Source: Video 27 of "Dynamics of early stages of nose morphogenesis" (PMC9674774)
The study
The author films living chicken embryos by time-lapse microscopy to study how tissue movements and mechanical forces shape the head and its sensory organs, particularly the nose. Movements are also measured by image tracking in some of the films.

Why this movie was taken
It is cited in the discussion of how the front part of the early embryo takes part in shaping the head. It shows the head region of one chicken embryo in a single greyscale panel. The paper says all its observations use white light, with no staining and no fluorescence, so brightness is not a molecular marker; a double slit enhances contrast. No treatment is mentioned. Scale bar 250 µm. No clock is printed; the exact stage, viewing side, magnification, frame interval and duration are not known. The file has 41 frames, about 37 of them distinct.

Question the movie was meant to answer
How, if at all, do the shape, position and orientation of the embryo's head change over time?

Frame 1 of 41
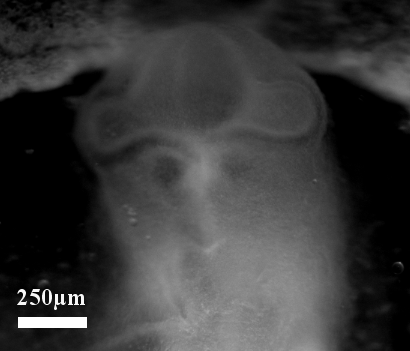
The system is the head of a living chick embryo at the stage when the forebrain has pushed out its two optic vesicles, the future eyes. Each vesicle is a hollow pouch of neuroepithelium covered by surface ectoderm, and its cavity is continuous with that of the forebrain. The ectoderm nearby will later form the lens and nasal placodes. In chick embryos generally, the head at about this age lifts off the blastoderm, bends ventrally and turns onto one side, driven by growth, epithelial tension and pull from attached membranes. The movie asks whether this head changes shape, position or orientation.

The forebrain now makes a broad dome at the front, about 900 µm across the vesicles. One vesicle is plainly rounded, its wall resolved as a thin rim just beneath the ectoderm; its partner looks less sharply bounded and sits slightly further back. That asymmetry could mean the head is already rolled a little, or simply lies obliquely. Behind the vesicles the head narrows, and a bright midline streak probably marks axial tissue or the floor of the brain. Extraembryonic tissue, probably the anterior blastoderm, meets the front of the head and spreads to both sides, so it could constrain or pull on it. Contrast here reflects scattering and thickness, and one frame cannot show motion.

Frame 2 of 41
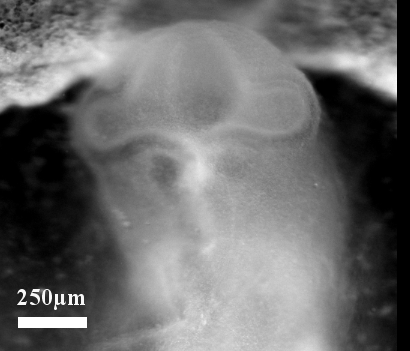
The head essentially holds its form over this step, but its front may already lean slightly to one side. The dome and the rounded vesicle move about 20–25 µm toward the less exposed side and the other vesicle about 12 µm, while the axial crease moves only about 7 µm and a speck on the flank surface moves slightly the other way. A shift shared by the whole frame could be image realignment, but this difference of some 10–20 µm within the embryo cannot, although it is small for a single step. The span across the vesicles stays about 900 µm, and the overall brightening is illumination, not tissue change.

The brighter view resolves the second vesicle as a rounded pouch too. Its vagueness in my first note was therefore partly dim lighting, although its more rearward position persists and still allows a slightly oblique head.

A second candidate for real movement is the anterior extraembryonic tissue beside that vesicle. Its free edge lies a few tens of micrometres further back relative to the head, and the gap between them looks narrower; the opposite side changes little. One-sided membrane advance or retraction could cause this, but newly visible dim edges may exaggerate it.

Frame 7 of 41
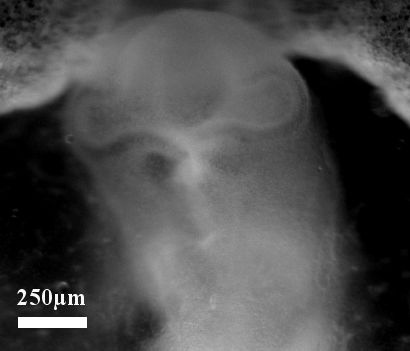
The front of the head swings a little to one side while the forebrain dome edges forward. Relative to the axial crease, the dome and the rounded vesicle move roughly 25–35 µm toward the less exposed side and the other vesicle about 15 µm, nearly all of it in the first three steps. A speck on the flank behind the rounded vesicle moves about 15 µm the opposite way, so more flank surface shows beyond the vesicle's outer wall. A slight yaw or the beginning of a roll would both do this; realignment alone could not. The speck also glides about 35 µm further forward than the crease, as if the surface layer slides over the deeper axis.

The dome looks rounder and lies roughly 10–25 µm further ahead of the vesicles' rear margin, whereas their span stays close to 900 µm. Neuroepithelial growth, perhaps with fluid pressure in the brain cavity, would inflate the dome this way, but a slight upward pitch or the evident focus change could mimic it.

The asymmetry at the extraembryonic tissue has grown. Beside the more rearward vesicle, the gap has largely closed and tissue meets or overlaps its front edge; beside the other, the junction has slipped slightly forward, exposing more ectoderm. Unequal membrane movement or a small turn of the head could each explain this.

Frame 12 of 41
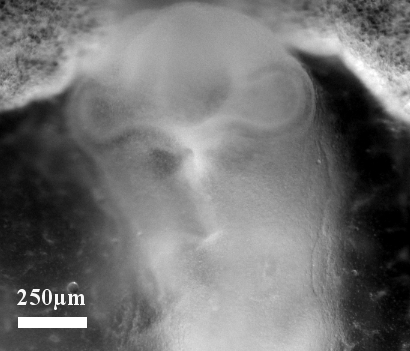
The front of the head is now gliding forward as a unit rather than inflating. The dome, both optic vesicles and the front of the midline streak have advanced about 10–25 µm, while the crease further back on the axis moved about 7 µm. The distance from dome to vesicle margin barely changed, so my earlier idea of a locally swelling forebrain is weakened; slight axial lengthening, or a gentle upward pitch, fits better. The rounded vesicle drifts about 20 µm back toward its own flank, so the earlier sideways swing is not building up.

The clearest change is at the exposed vesicle, where the junction with extraembryonic tissue slid about 35 µm forward in small, steady steps, baring more ectoderm. The tissue's free edge straightened, as a sheet under tension might. Behind this vesicle, fine lengthwise folds that were just traceable before became longer and more distinct along the head's flank. They probably mark surface ectoderm or attached membrane pulled along the axis or squeezed across it, although brighter, sharper imaging makes them easier to see.

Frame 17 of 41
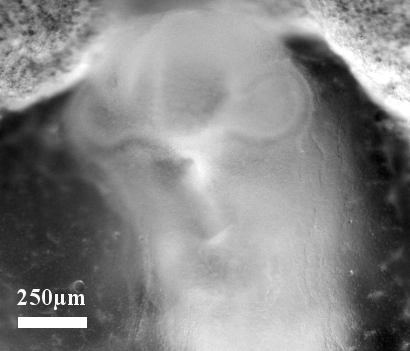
The head now begins to roll, and its front reverses its forward glide. A speck on the surface behind the exposed vesicle travels about 60 µm toward the midline in steady steps, while the axial crease shifts about 18 µm the other way and the folded flank spreads outward. Near-surface tissue sweeping inward as the side of the head comes into view is what a roll about the long axis would produce, although a surface membrane sliding over the head could carry the speck too. The opposite flank shifts inward, which agrees with the roll.

The dome and both vesicles fall back about 20–30 µm, whereas the crease falls back only about 7–10 µm, so the stretch between them looks roughly 15 µm shorter. That weakens axial lengthening and favours a changing pitch, perhaps early flexure, though tissue shortening could look similar. The two vesicles retreat by similar amounts and their span stays near 900 µm.

Next to the exposed vesicle, the extraembryonic tissue keeps withdrawing, opening a wider cleft partly spanned by a faint film, probably a stretched membrane. The steady separation fits a loosening attachment, but cannot show whether head or sheet drives it.

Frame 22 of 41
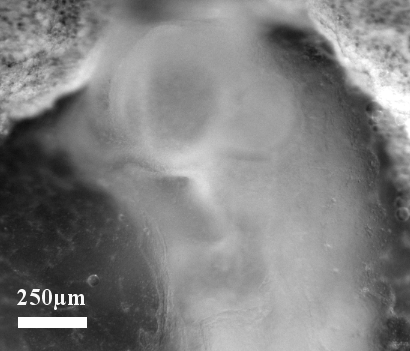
The head now appears to be rolling about its long axis as well as bending out of the image plane, probably the start of the combined torsion and flexure typical of chick embryos. The exposed vesicle moves steadily toward the midline, its outer wall travelling roughly 40–50 µm inward, while its partner narrows and loses its clear outer wall. The span across the pair, long near 900 µm, therefore shrinks.

The body behind shifts the opposite way: the axial crease moves about 15 µm, the flank beside the exposed vesicle spreads into the cleft and smooths its folds, and the other flank draws about 40 µm inward and gains crowded folds. This strengthens the earlier evidence of roll, as a simple sideways drift would not move the two levels oppositely, although bending or skew may contribute.

The dome falls back about 40 µm and the vesicles' rear margin about 50–60 µm, against about 20 µm for the axial crease, so flexure probably continues. Defocus of the exposed vesicle fits a change in depth. Extraembryonic tissue beside it no longer withdraws clearly, so membrane retreat alone cannot explain this turning.

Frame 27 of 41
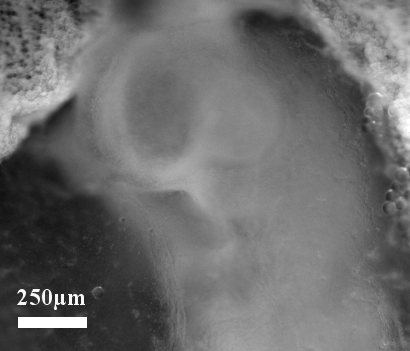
The head keeps twisting relative to the body, but its front now swings sideways as a unit. Both outer walls move about 50–60 µm toward the less exposed side, so their span no longer shrinks clearly. The body just behind shifts the opposite way, carrying its folded flank about 15–30 µm inward, which supports torsion over simple drift, though lateral bending could contribute.

The oval, thick-walled chamber between these walls travels furthest, about 70 µm at a steady pace, and its rim grows clearer. It is probably the forebrain cavity or an optic vesicle turning to a new viewing angle, with some help from focus. The bright notch behind it falls back about 50 µm and the axial crease about half as far, consistent with continuing flexure.

Ahead of the exposed vesicle the cleft widens. On the opposite side, the extraembryonic edge shifts outward and back with the head and shows a rough, thickened ridge late in the interval. The head could be pushing and crumpling this sheet, although active membrane pull remains possible.

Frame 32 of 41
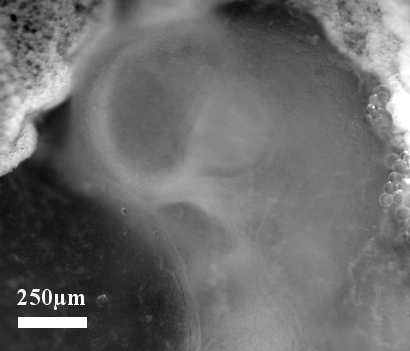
The head keeps turning while its forward chamber opens into a larger profile, though the sideways swing slows: the outer wall moves about 25–40 µm, against 50–60 µm before. The chamber grows steadily in width and length. Its lit wall looks thinner, and its rear limit falls back about 45 µm. Rotation towards a side view would do this, although fluid pressure or growth could also enlarge the cavity.

The rounded pouch beside it gains a sharper rear border, so it is probably an optic vesicle coming into face view, with the chamber being forebrain. Beyond it, a broad, smoothly curved surface now fills most of the former cleft, probably the side and back of the head brought into view by the roll. The notch behind broadens from an angle into an arch, consistent with continuing flexure.

The body flank on the chamber's side moves about 50 µm inward, opposite to the head, supporting torsion with some bending. The nearby extraembryonic edge thickens into rounded lobes, partly across an open gap from the head. That weakens my pushing explanation and favours retraction or curling of a free edge. On the exposed side, the sheet slides some 40 µm forward as the head falls back, and the cleft extends further across the front.

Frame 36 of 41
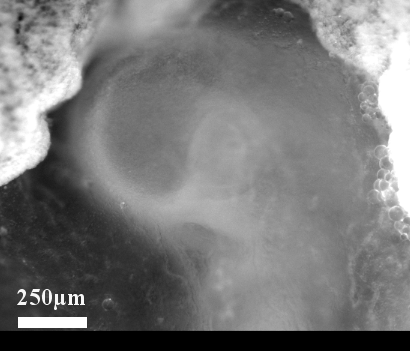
The head keeps bending toward the body while the sideways swing of its front slows. The forebrain chamber and the vesicle beside it slide back steadily by about 60–75 µm with little further enlargement, and the arched notch behind falls back too and shrinks, while the bright patches in the body move less than half as far. That relative shift cannot come from image realignment and supports continuing flexure. The head's outer wall moves only about 12 µm sideways, but the body flank still travels about 35 µm the opposite way at nearly its earlier pace, so torsion has eased rather than stopped.

The pouch beside the chamber narrows, sharpens and shows a clearer inner arc or ring, which stays visible over several frames. This strengthens its reading as an optic vesicle in face view; the ring may be a lens forming or the vesicle folding into a cup, although focus could have revealed existing structure.

The lobed extraembryonic edge now advances toward the head, roughly halving the gap, yet a new cleft opens further forward. My retraction idea therefore looks too simple; curling or inward sagging of a loosening sheet fits better. The opposite sheet's margin also shifts inward by about 30–40 µm. Both edges closing on the head could also reflect its sinking into a pouch of proamnion, which lifts the surrounding membranes dorsally at about this age in chick [PMC3960272].

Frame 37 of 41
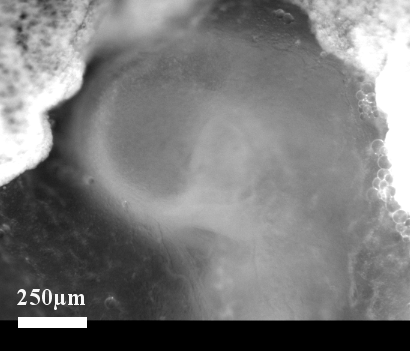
The head changes little over this single step, but still creeps back toward the body. The forebrain chamber, the optic vesicle and the notch behind them all fall back about 10 µm while the bright patches in the body stay level, so flexure is probably continuing. The same three structures shift about 10 µm toward the midline, opposite to the earlier swing of the head, against about 3 µm for the patches, so torsion shows no clear further progress. One small reversal cannot show that it has ended.

The optic vesicle stays beside the chamber. Its rear border softens, but the inner arc remains visible, so a forming lens or optic cup is still a fair reading, without being proved.

The lobed extraembryonic edge follows the head's surface only slightly. Along the opposite sheet, the round bodies, probably yolk droplets, shift slightly toward the head and forward, and faint creases lie over the nearby tissue. Slight sheet deformation could explain both, but illumination and focus also changed.

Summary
The early chick head is a fluid-filled neural tube with optic vesicles, covered by ectoderm and bordered by extraembryonic sheets. In chick embryos generally, growth, epithelial tension and membrane forces make it bend ventrally and turn onto one side. With no clock printed, I time events by frame.

In frames 1–12, the head showed a vesicle on each side, about 900 µm across; its front first swung some 20–40 µm sideways relative to the body (frames 1–5), then advanced slightly. By frame 17, the front had reversed, the cleft beside the exposed vesicle had widened and flank surface was sweeping toward the midline, the first sustained sign of roll. From frames 17 to 22, that vesicle moved toward the midline, its partner faded from view, and the flanks behind shifted the opposite way. From frames 22 to 32, the front swung sideways and the exposed vesicle came nearly face-on beside a large chamber, probably forebrain. In frames 32–37, bending toward the body continued and the front's swing slowed, though the body flank kept moving until at least frame 36. The extraembryonic sheets deformed throughout, becoming lobed on one side.

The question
The movie answers this partly. Orientation clearly changes: frames 1 and 7 show a nearly symmetric head, frame 22 shows it mid-turn, and frames 32 and 37 show an oblique side view with one vesicle beside the chamber. This is best explained by torsion combined with flexure. Position changes too, because the chamber and notch fall back relative to the body's bright patches. Image realignment, visible as an empty strip in frame 37, makes absolute displacement unreliable, so I rely on shifts between parts of the embryo. The outline changes strongly, but one projection cannot separate true reshaping from a new viewing angle. Angles, speeds, handedness and the driving force remain unresolved, and I cannot confirm that turning ended.

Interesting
1. The cleft beside the exposed vesicle was widening before and during the onset of the main turn (frames 7–22). Loosening attachment might release one side and permit rotation. But the front had already swung slightly in frames 1–5, and surface tissue was sweeping inward by frames 13–17, so the order is less clean than it first looks and causation is a guess. Cutting this attachment early, or the opposite one, in stage-matched embryos would test whether the onset or direction of turning changes.

2. Crowded lengthwise folds formed along the flank moving inward, while the other flank smoothed (frames 17–32). They could be ectoderm or membrane buckling under torsion. I am moderately sure of the folds, less of their cause. Laser cuts across and along them, with membrane-labelled cells, would show tension and identify the layer.

3. Round bodies grew more conspicuous along the sheet beside the exposed vesicle (frames 22–37). They may be yolk droplets released as the sheet deforms, or blebs from damaged cells. I am confident they are there, but not of their identity. Lipid and cell-death dyes, with an undisturbed control, would distinguish these.

